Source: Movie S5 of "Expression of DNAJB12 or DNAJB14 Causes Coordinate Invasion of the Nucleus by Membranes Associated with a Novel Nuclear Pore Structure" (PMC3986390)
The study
The authors over-express DNAJB12 or DNAJB14, transmembrane proteins of the endoplasmic reticulum (ER) that act as co-chaperones for Hsc70/Hsp70, in cultured cells. They examine the cells' membranes by immunofluorescence, electron microscopy and live imaging.

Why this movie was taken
It is part of the live-imaging series following the over-expressed protein over time. CV1 cells (monkey kidney line) were co-transfected with plasmids for DNAJB12-mCherry (red) and lamin B receptor-eGFP (LBR-eGFP, green; LBR is an inner nuclear membrane protein). Yellow means both signals overlap. Single merged panel, spinning-disc confocal, 60x objective, 37 °C. Imaging in this series began 36 h after transfection, with one image every 15 min. The file has 39 frames, so about 9.5 h if each frame is one time point (not confirmed). No clock or scale bar is visible in the frames checked; scale is not stated.

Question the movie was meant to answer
Where in the cell are the DNAJB12 and LBR signals, and do the number, shape or position of the labelled structures change over time?

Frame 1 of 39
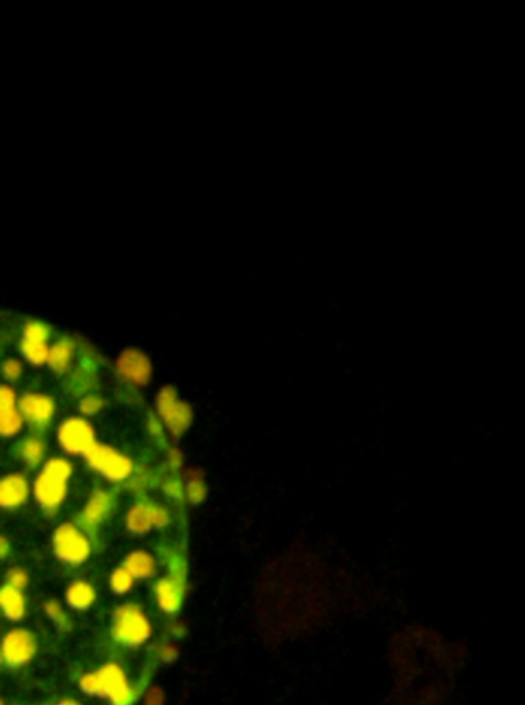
The endoplasmic reticulum (ER) and nuclear envelope form one continuous membrane system: the ER runs into the outer nuclear membrane, which joins the inner membrane at the nuclear pores. DNAJB12 is anchored in the ER and normally recruits Hsc70/Hsp70 to handle membrane proteins, including misfolded ones bound for degradation [PMC9894267]. LBR is made in the ER, diffuses past the pores and is held at the inner membrane by lamin B and chromatin [PMC5617974], so it should mark a thin nuclear rim. The experiment asks where both proteins go when DNAJB12 is in excess.

About 36 h after transfection, that layout is already strongly altered. LBR still traces a thin, smooth nuclear boundary, but both proteins also concentrate in dozens of rounded bodies within the nuclear outline, some touching or joined as dumbbells. Since both are membrane proteins, the bodies are probably packed membrane derived from the nuclear envelope; in a HeLa cell of the same movie series, DNAJB12-rich spots of this kind arise along the LBR rim. One optical section cannot separate free intranuclear bodies from envelope infoldings. Between them, LBR forms fainter patches and strands with little DNAJB12. Several smaller bodies sit just outside the rim, some relatively richer in DNAJB12. The brightest bodies look saturated, so overlap shows shared location, not protein ratio. Two faint, DNAJB12-enriched patches lie away from the nucleus. The larger spans only about a quarter of the nucleus, so it is more likely a compartment of the cytoplasm than a neighbouring cell, but its identity is unknown.

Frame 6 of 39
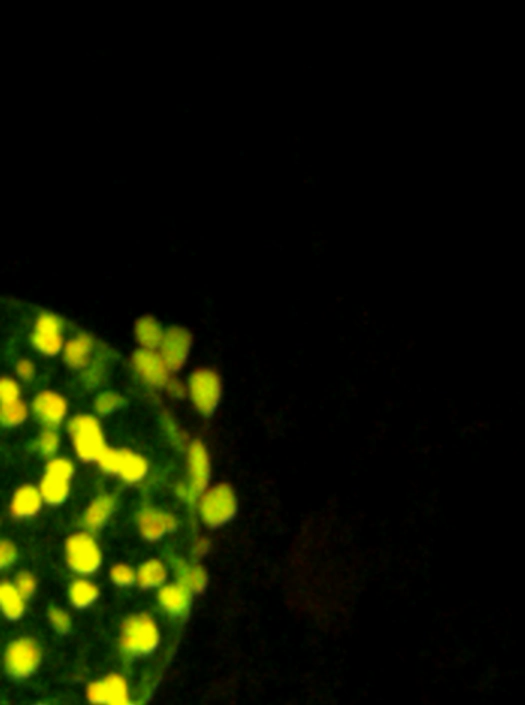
The two populations of bodies behave differently, which suggests that they sit in different surroundings. Over roughly 75 minutes, if each frame is one time point, the bodies inside the nuclear outline keep their arrangement. The large dumbbell only bends at its joint and does not visibly fuse or split, so these bodies are probably held by chromatin or by attachments to the envelope.

The bodies outside the LBR rim are more mobile, and more large ones come into view. One moves away from the rim as a teardrop trailing a thin thread, which suggests membrane still tethered and pulled by ER movement or motors. Others gather in a cluster, and an elongated body and a round one appear farther along the rim. With 15-minute gaps and a single plane, they could have grown, arrived or moved into focus.

The outer group looks richer in LBR than at the start, mainly because its most DNAJB12-rich member, which enlarges and shows a dim spot, leaves view in mid-interval. The teardrop keeps its balance of the two markers, while the neighbouring cluster's balance shifts only modestly. The change therefore does not show that individual bodies broadly exchanged protein. Away from the nucleus, the smaller DNAJB12-enriched patch disappears and the larger one persists more faintly.

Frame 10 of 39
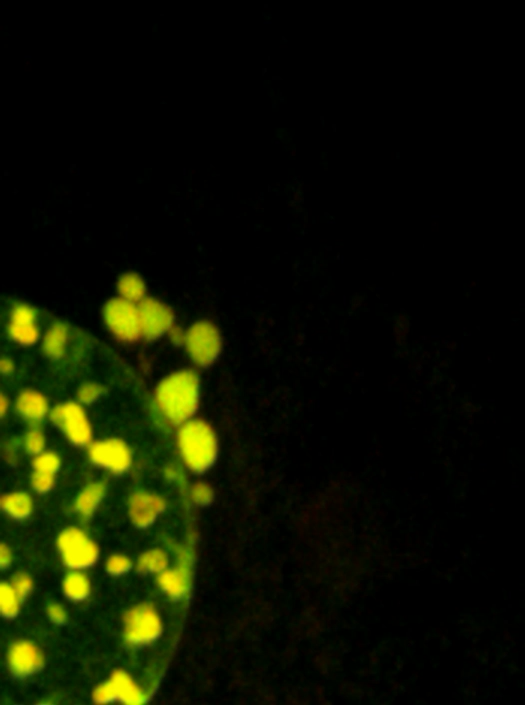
The outer bodies behave as a linked membrane network that moves along the nuclear surface. Over about an hour they shift around the rim in one direction, farther than the slight rotation of the nucleus, while the upper cluster also lifts off and rearranges without merging. Faint, relatively DNAJB12-rich threads run from that cluster toward the rim. They are probably ER membrane, which would let motors or ER flow shift the bodies while they stay connected.

Next to the rim, the spindle-shaped body progressively broadens and brightens while keeping contact with its rounder neighbour. Membrane may be feeding into it, but its rotation or rise into focus could look the same.

Inside the nucleus, the overall pattern persists, but the large dumbbell's neck thins until its lobes only just touch. The earlier note's unsplit dumbbell may therefore be dividing, or its neck may be leaving the plane. A few inner bodies have dim centres, consistent with membrane wrapped around an unlabelled core rather than a uniform protein clump.

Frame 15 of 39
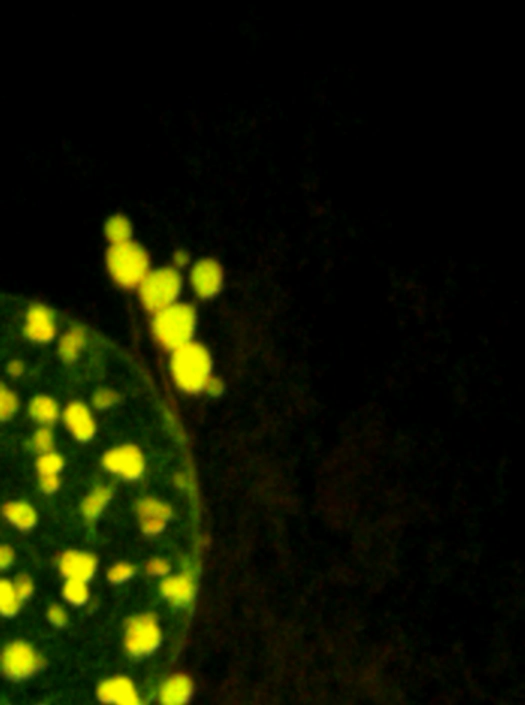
The outer bodies are leaving the nuclear surface while apparently staying tethered to it. Over about 75 minutes the pair at the rim moves steadily up and off the envelope, faster than the upper cluster, and catches up so that the bodies line up in a chain. They touch but stay distinct, so contact alone does not fuse them. DNAJB12-rich threads lengthen between the chain and the rim and run just outside the LBR line, as expected of ER or outer nuclear membrane. Motors or ER flow probably pull the chain, but the movie cannot identify the force. The former spindle rounds up without clear further growth, weakening the membrane-feeding idea. Another body enters along the rim at the field edge.

Inside, the dumbbell's lobes now sit clearly apart, consistent with division or a neck leaving focus, while another pair closes its gap without merging. The inner bodies are therefore confined but not fixed, as I first implied.

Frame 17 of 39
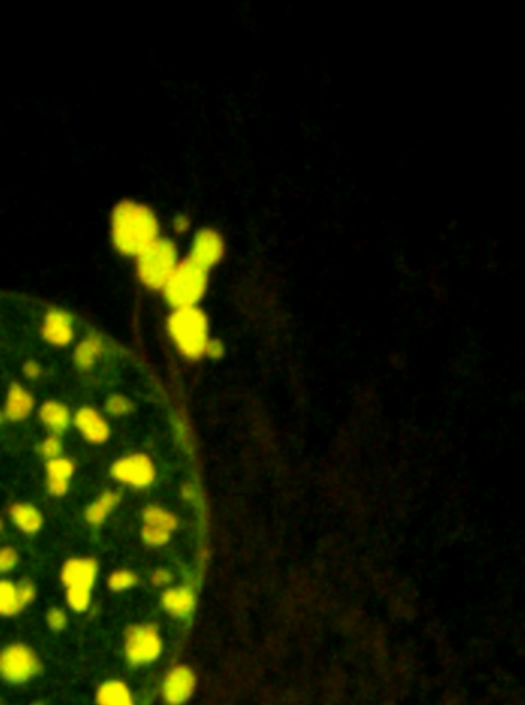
At least one pair of outer bodies now appears to coalesce, so their packed membrane can probably merge and relax. The small body at the far end of the chain sinks into its larger neighbour, passing through a lopsided, joined shape before becoming a single, larger, rounded body within about 30 minutes. A neck between already continuous membranes could have widened, or ER fusion machinery could have joined them; one rotating behind the other in this single plane could look similar. My statement that contact alone does not fuse the bodies therefore needs limiting, since the other chain members still touch but remain distinct.

The chain keeps moving away from the nucleus, and a formerly separate side body comes into contact with it. DNAJB12-rich threads still fan back to the rim, supporting a lasting ER tether.

Inside, the arrangement holds, but the pair that was closing its gap now shares a broader junction, consistent with early merging or a shift in focus.

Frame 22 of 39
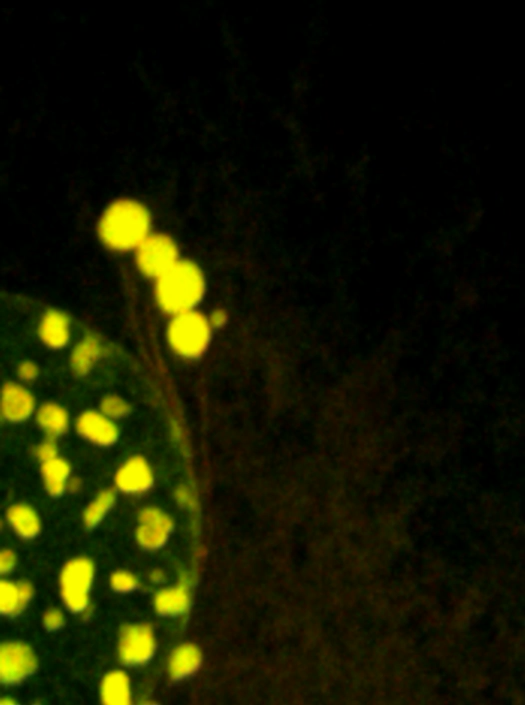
The outer bodies merge again, which strengthens the view that their contents can flow and relax. The side body that had reached the chain joins its neighbour within one frame interval as a single oval, then rounds up over about 30 minutes into a body with roughly 1.4 times the neighbour's former area, and it stays that size. This is hard to explain by one body passing behind another. The earlier far-end merger relaxes less directly: a lobe bulges out again before that body rounds by the end of the interval. Slow rounding suggests viscous, reorganising membrane driven toward a compact shape, rather than a rigid aggregate. The other large chain members stay distinct, and a small satellite separates and touches again without merging, so an extra step, such as opening a shared neck, is probably limiting.

The surrounding ER becomes visible as a cytoplasmic haze containing both DNAJB12 and LBR. Its texture drifts along the nucleus while the chain's outward movement largely stops. Several DNAJB12-rich threads still link the chain to the rim, so they are probably holding it against the moving cytoplasm. The lower rim body moves along the envelope toward the chain.

Inside, several bodies keep their places but lose their lobes or become rounder, so local remodelling probably occurs there too, although focus shifts could contribute.

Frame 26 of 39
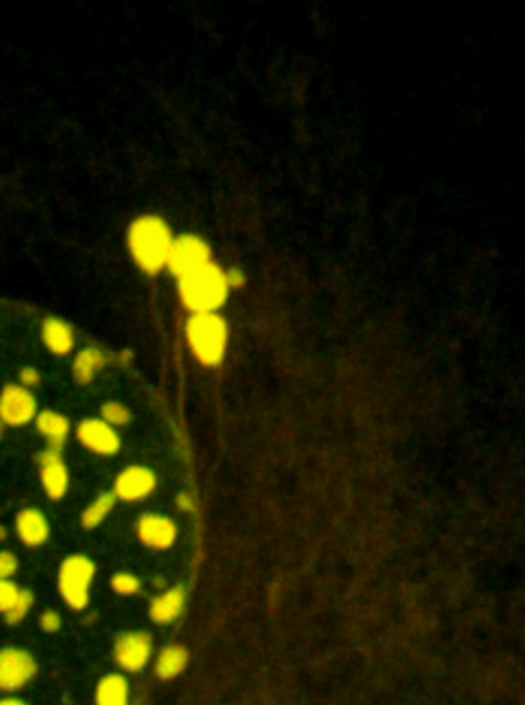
The tethers now appear to carry tension, and the outer bodies are soft enough to yield to it. Over about an hour, the body nearest the nucleus develops a point that sharpens into a teardrop, and the body at the far end follows later. Both tips face DNAJB12-rich threads running back toward the nuclear rim, which supports direct membrane attachment. Meanwhile the surrounding ER, which roughly doubles in brightness for both markers, streams along the nucleus by more than one body-width. The chain swings sideways by only about half a body-width and compacts, while the nucleus barely moves. Cytoplasmic flow past a tethered chain is therefore a likely source of the load, although motors acting on the bodies remain possible.

The threads spread and straighten as the chain swings. The two middle bodies press more closely together but keep separate outlines, and the satellite shifts from one chain member to the next without merging. A small body appears at the rim and persists there, while the lower rim body's approach does not continue.

Inside, one lobed body smooths into an oval, consistent with continuing local relaxation or a focus change; most others hold their places.

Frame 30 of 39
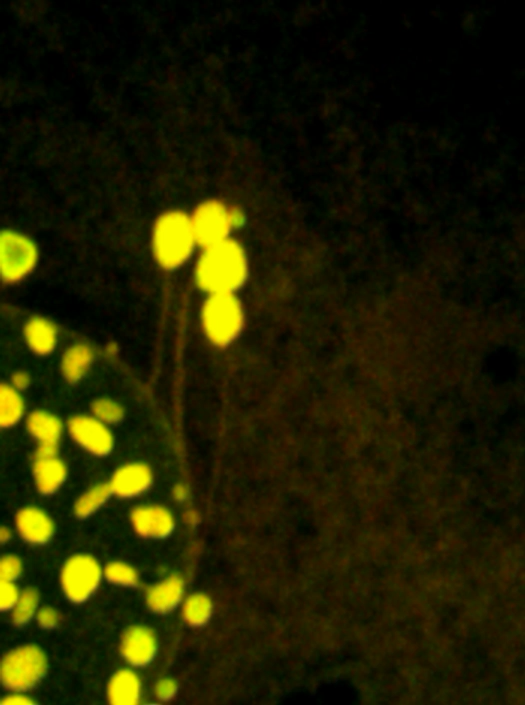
The tethers hold, but the load on the outer bodies seems to fluctuate. Over about 45 minutes the teardrops of the nearest and far-end bodies blunt, then both bodies lengthen again in the last interval, and their DNAJB12-rich threads persist throughout. Packed membrane probably relaxes when local pull eases and yields again when it returns. The threads look straighter as the chain shifts farther around the nucleus, so tip shape is not a simple tension gauge, as my last note implied. The surrounding ER moves the same way, which makes bulk cytoplasmic flow a likely carrier of the chain. The two closely pressed middle bodies pivot apart into distinct lobes, and the satellite moves on to the next member, again without merging.

A large body enters beside the nucleus with an LBR-rich shell and dim centre, consistent with membrane around an unlabelled core. Its composition shows that the outer bodies are not uniform. The lower rim body resumes its movement along the envelope, and another small one appears behind it. A gap containing neither marker enters the ER haze below, perhaps a large vacuole or a break in the ER.

Inside, the lobed body becomes round and a rod-shaped body joins its neighbour end to end, consistent with local remodelling or a focus shift.

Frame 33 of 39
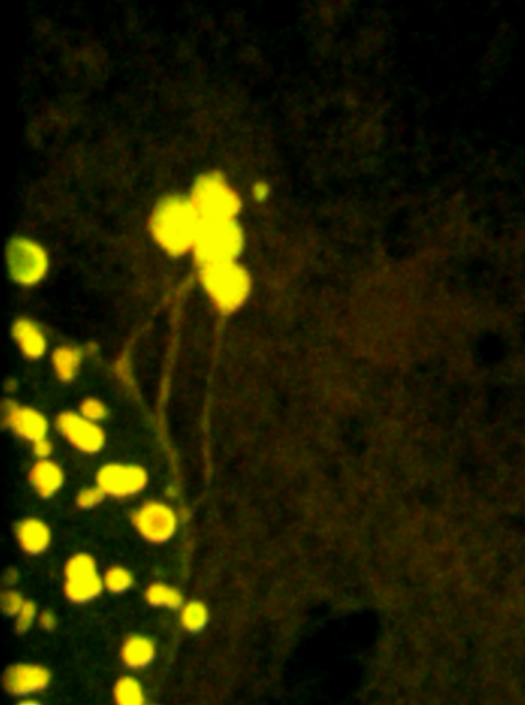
The tethers show their membrane nature more clearly: one DNAJB12-rich thread now meets the nuclear rim at a tent-shaped base, as expected if it is continuous with ER or outer nuclear membrane and pulls on it. The thread to the lowest outer body kinks while that body is blunt, then straightens as its tip sharpens again, so tip shape may track local tension better than I last allowed. The threads also look slightly brighter, though focus could explain that.

Over about 45 minutes the chain folds into a tight cluster. The outlines of its upper members run together at the tightest point, but four large lobes can be picked out again afterwards, so overlap rather than fusion is likely. The satellite detaches and stays separate, again without merging. The lowest body moves along the nucleus about as far as the surrounding ER texture, and the marker-free gap in the ER advances and enlarges in the same direction, so the cytoplasm beside the nucleus is moving as a whole.

Inside, the body that I described as relaxing to round becomes lobed again, so rounding there is not a one-way process. The rod shortens as its neighbour elongates, consistent with membrane transfer or rotation. Another body near the rim acquires a ringed profile with a relatively DNAJB12-rich centre, unlike the outer body's LBR-rich shell and dim core, suggesting varied internal organisation.

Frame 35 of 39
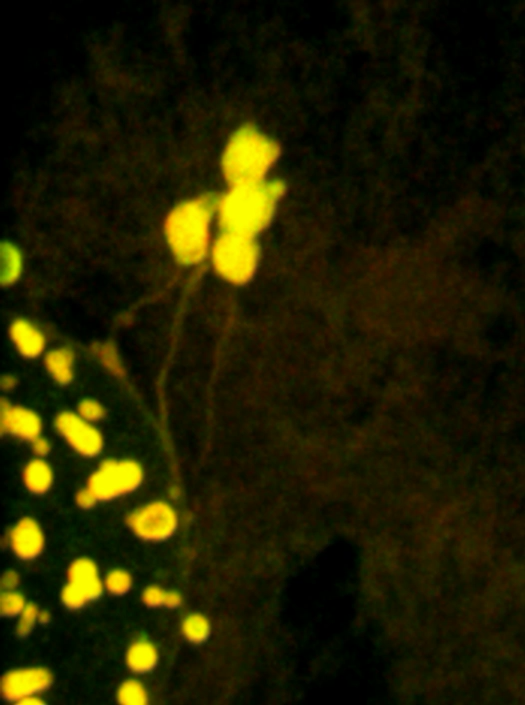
The outer cluster opens again, showing that its tight packing was reversible and that its bodies had not fused. Over about 30 minutes it moves farther from the nucleus. The far-end body first stretches outward, then narrows at its junction with its neighbour, while the side body pulls away but keeps a thin, relatively LBR-rich bridge. That bridge suggests that membrane links the bodies to each other as well as to the rim, although blurred, overlapping edges could mimic it. The satellite touches a middle body again, so the separation I described was temporary.

The tethers respond differently. The tent-shaped base broadens, then compacts against the rim, while a bead appears along its bent thread, perhaps membrane redistributing from the base. The lowest body rounds as its thread fades near the rim, consistent with slackening, detachment or loss of focus.

Inside, most bodies stay put; the ringed body becomes oval but keeps its DNAJB12-rich centre, so that organisation persists.

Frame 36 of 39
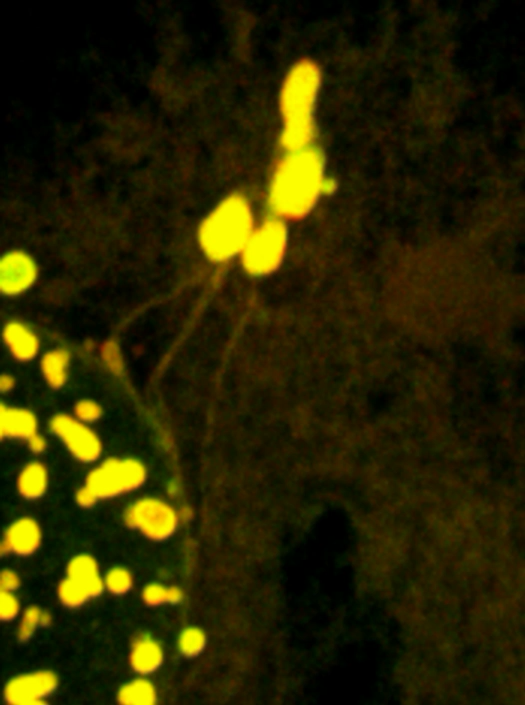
The outer chain is being pulled lengthwise, and its packed membrane appears to deform quickly. Within one frame interval, the far-end body goes from a compact shape to a long, waisted rod, and the middle body lengthens along roughly the same axis. The ER on the side away from the chain shifts sideways in the same direction, while the nucleus barely moves. The load therefore probably comes largely from cytoplasmic ER flow, with possible motor pulling at the outer end, resisted by the tethers. The far-end body moves several times farther than that ER, so flow alone may not be enough. This stretching is faster than the rounding of about 30 minutes after the earlier merger, as expected if active force deforms viscous membrane that then relaxes slowly. However, bodies inside and outside the nucleus brighten and sharpen together, so a focus change contributes and the apparent lengths are uncertain.

The middle body separates from the one nearest the nucleus except for a faint, LBR-rich link. The side body loses its visible bridge and touches the nearest body instead, so that bridge may have been brief or only overlapping edges.

All three DNAJB12-rich threads persist. The lowest is again traceable toward the rim, making the detachment I suggested unlikely. The bead is no longer seen on its thread, but a small spot with much more DNAJB12 than LBR now lies beside the tether's base. Inside, most bodies hold their places.

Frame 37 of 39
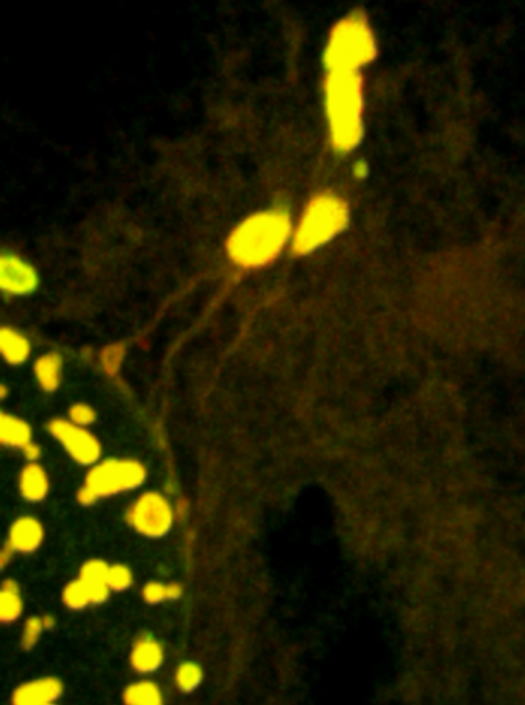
The outer chain is now drawn apart into two pairs, but thin membrane probably still links them. Within one frame interval, the outer pair moves farther from the nucleus, and its middle body stretches into a narrow rod whose apparent area does not increase, as expected if existing membrane is reshaped rather than added. Faint threads span the new gap toward the nearest body, supporting continuity, although the broad contacts are lost. The outer pair travels farther than the ER beside the chain, so motors or a faster local flow probably load the outer end while tethers hold back the inner pair: the nearest body becomes a teardrop pointing toward its DNAJB12-rich thread. That thread is harder to follow to the rim.

The far-end body shortens in the same interval, so shape recovery is not always slow, as I suggested, unless it rotated. The LBR-rich satellite separates again.

The ER haze withdraws from part of the cytoplasm behind the chain, so this stretching coincides with a wider rearrangement of the ER. The body with the LBR-rich shell becomes oval, its dim core clearer. The lower rim body moves along the envelope away from the chain. The DNAJB12-rich spot now touches the tether close to its base. Inside the nucleus, a small body comes into contact with a lobed neighbour; most others stay put.

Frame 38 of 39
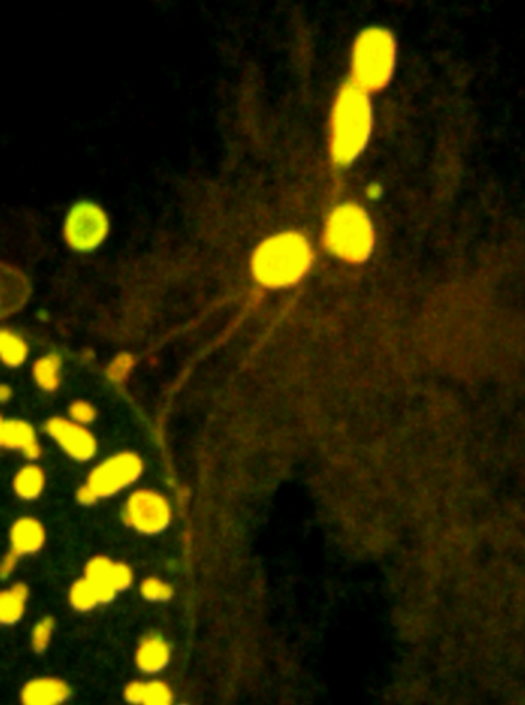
The load on the outer chain has eased or been redistributed, and part of its packed membrane rounds back up within one frame interval. The teardrop becomes nearly round, the middle rod thickens into a spindle without clearly shortening, and the outer pair shifts sideways rather than farther out. The ER beside the chain, which had been streaming along the nucleus, reverses direction in the same interval, so a change in cytoplasmic flow could have relieved the load. The inner pair separates, yet a DNAJB12-rich thread now clearly spans the larger gap to the middle body, strengthening the case for membrane continuity along the chain.

Two rim-directed threads meet at the side body. The third reaches that body's flank, close to the gap beside the former teardrop, so it may have slid or may pass behind the side body to its earlier attachment. The tent-shaped base compacts into an oval against the rim.

The body with the LBR-rich shell rounds up and moves well away from the rim without a visible tether, into cytoplasm from which most ER signal has withdrawn. Behind it, a faint, thin-walled profile appears beside the envelope. It resembles sacs that, in another CV1 cell of the series, swell from the envelope and later condense into dense bodies, so it may be a less packed compartment newly in view. The lower rim body is no longer visible. Inside the nucleus, the arrangement largely holds.

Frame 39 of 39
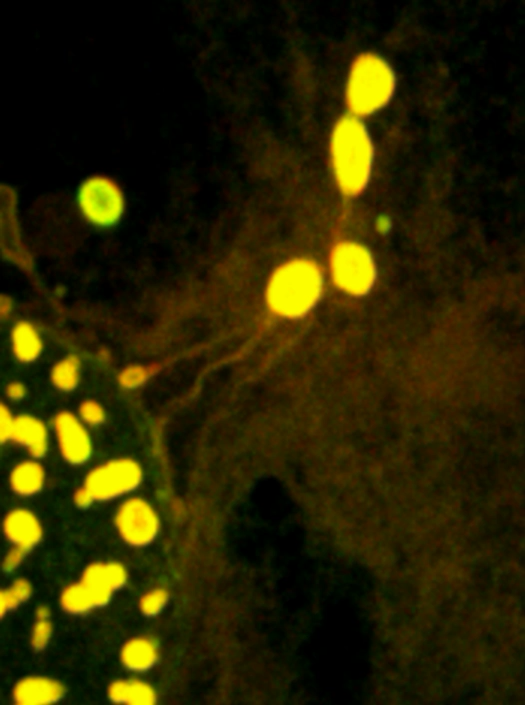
The outer chain moves back as a unit, together with the cytoplasm around it. All four large members shift toward the nucleus and around it, farther than the nucleus rotates, and the neighbouring ER texture moves a similar distance in the same direction. This is therefore probably a bulk ER recoil carrying the chain rather than shortening of the tethers alone. The chain's spacing barely changes, and the DNAJB12-rich thread still spans the gap between the two pairs. The middle rim-directed thread now kinks, suggesting slack. The far-end body becomes egg-shaped, its contact with the middle spindle narrowing without parting. ER haze thickens around the inner pair and the tethers while more of the cytoplasm behind them clears.

The former tent-shaped base shows a dim centre, consistent with a small membrane compartment at the attachment, and the DNAJB12-rich spot that had lain beside it now abuts its tip along the thread. The body with the LBR-rich shell moves farther out, still without a visible tether. Behind it, the thin-walled profile becomes an angular sac with a tail toward the rim, so it is probably a deformable cisterna linked to ER or envelope.

Inside the nucleus, most bodies keep their relative places, and the ringed body keeps its DNAJB12-rich centre. The lasting contrast is confined inner bodies versus mobile, linked outer ones.

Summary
DNAJB12 is an ER-anchored co-chaperone, and LBR reaches the inner nuclear membrane through the ER, so the two proteins share one continuous membrane system. When imaging began, about 36 h after transfection, both were already concentrated in dozens of rounded bodies inside the nuclear outline and in a few outside it. The times below assume one frame per 15 min. The inner bodies kept their broad arrangement for 9.5 h, with local rounding, joining and re-lobing. The outer bodies formed a chain that had left the nuclear surface by 3.5 h, while threads, probably ER or outer nuclear membrane, still linked it to the rim. Two apparent mergers followed, at about 4 and 4.25 h, with rounding complete by 5.25 h, leaving four large members. The chain later swung, compacted and reopened while the surrounding ER, increasingly visible with both markers, streamed along the nucleus. From about 8.5 to 9 h the chain stretched outward and separated into two thread-linked pairs; by 9.5 h the ER had reversed direction and carried the chain back. Tethered, soft, packed membrane loaded at least partly by cytoplasmic flow explains this best, but the forces and ultrastructure were not shown.

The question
The movie answers partly. DNAJB12 and LBR share most bodies within and outside the nuclear outline; LBR also marks the rim, while the threads and the cytoplasmic haze carry both markers, with more DNAJB12 relative to LBR than the rim's interior side (frames 1, 15, 30, 36). Shape and position clearly change outside: bodies leave the rim, merge, stretch, round and recoil (frames 15–22 and 35–39). Inside, positions largely persist and shapes change modestly. Outer-body number changes through arrivals and apparent mergers, but a net trend in number cannot be established from one plane of part of one nucleus. Formation of the dense bodies is not seen, because they exist in frame 1, and saturation prevents protein ratios from being measured in the brightest ones. Optical sections cannot separate free intranuclear bodies from envelope infoldings.

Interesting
First, DNAJB12 and LBR both rise in the cytoplasmic ER, from almost nothing to a clear haze, while LBR between the intranuclear bodies falls by about half and the bodies stay saturated. LBR may be overflowing into or redistributing to the ER, or expression may still be increasing. Confidence in the rise is high, because dark areas stay dark, but low for its cause, because bleaching, focus and a clipped black level could contribute. Unsaturated z-stacks with photoactivatable LBR would test this.

Second, the threads bend, straighten and persist as the bodies deform, and the chain holds back when the ER streams past and returns when the ER recoils. This suggests continuous, load-bearing membrane in a moving cytoplasm. Confidence is moderate. FRAP or photoactivation along a thread, correlative electron tomography, laser cutting and microtubule or actin disruption would separate continuity from force.

Third, internal organisation differs: one outer body has an LBR-rich shell and dim core, an inner body keeps a DNAJB12-rich centre, and a thin-walled sac appears late beside the envelope. In another CV1 cell of the series, such sacs swell from the envelope, trail threads and condense into dense bodies, so the outer chain may be the condensed stage of the same process. Confidence is moderate for the differences and low for their cause. Super-resolution imaging, a luminal ER marker, swapped fluorophores and earlier imaging would test it.

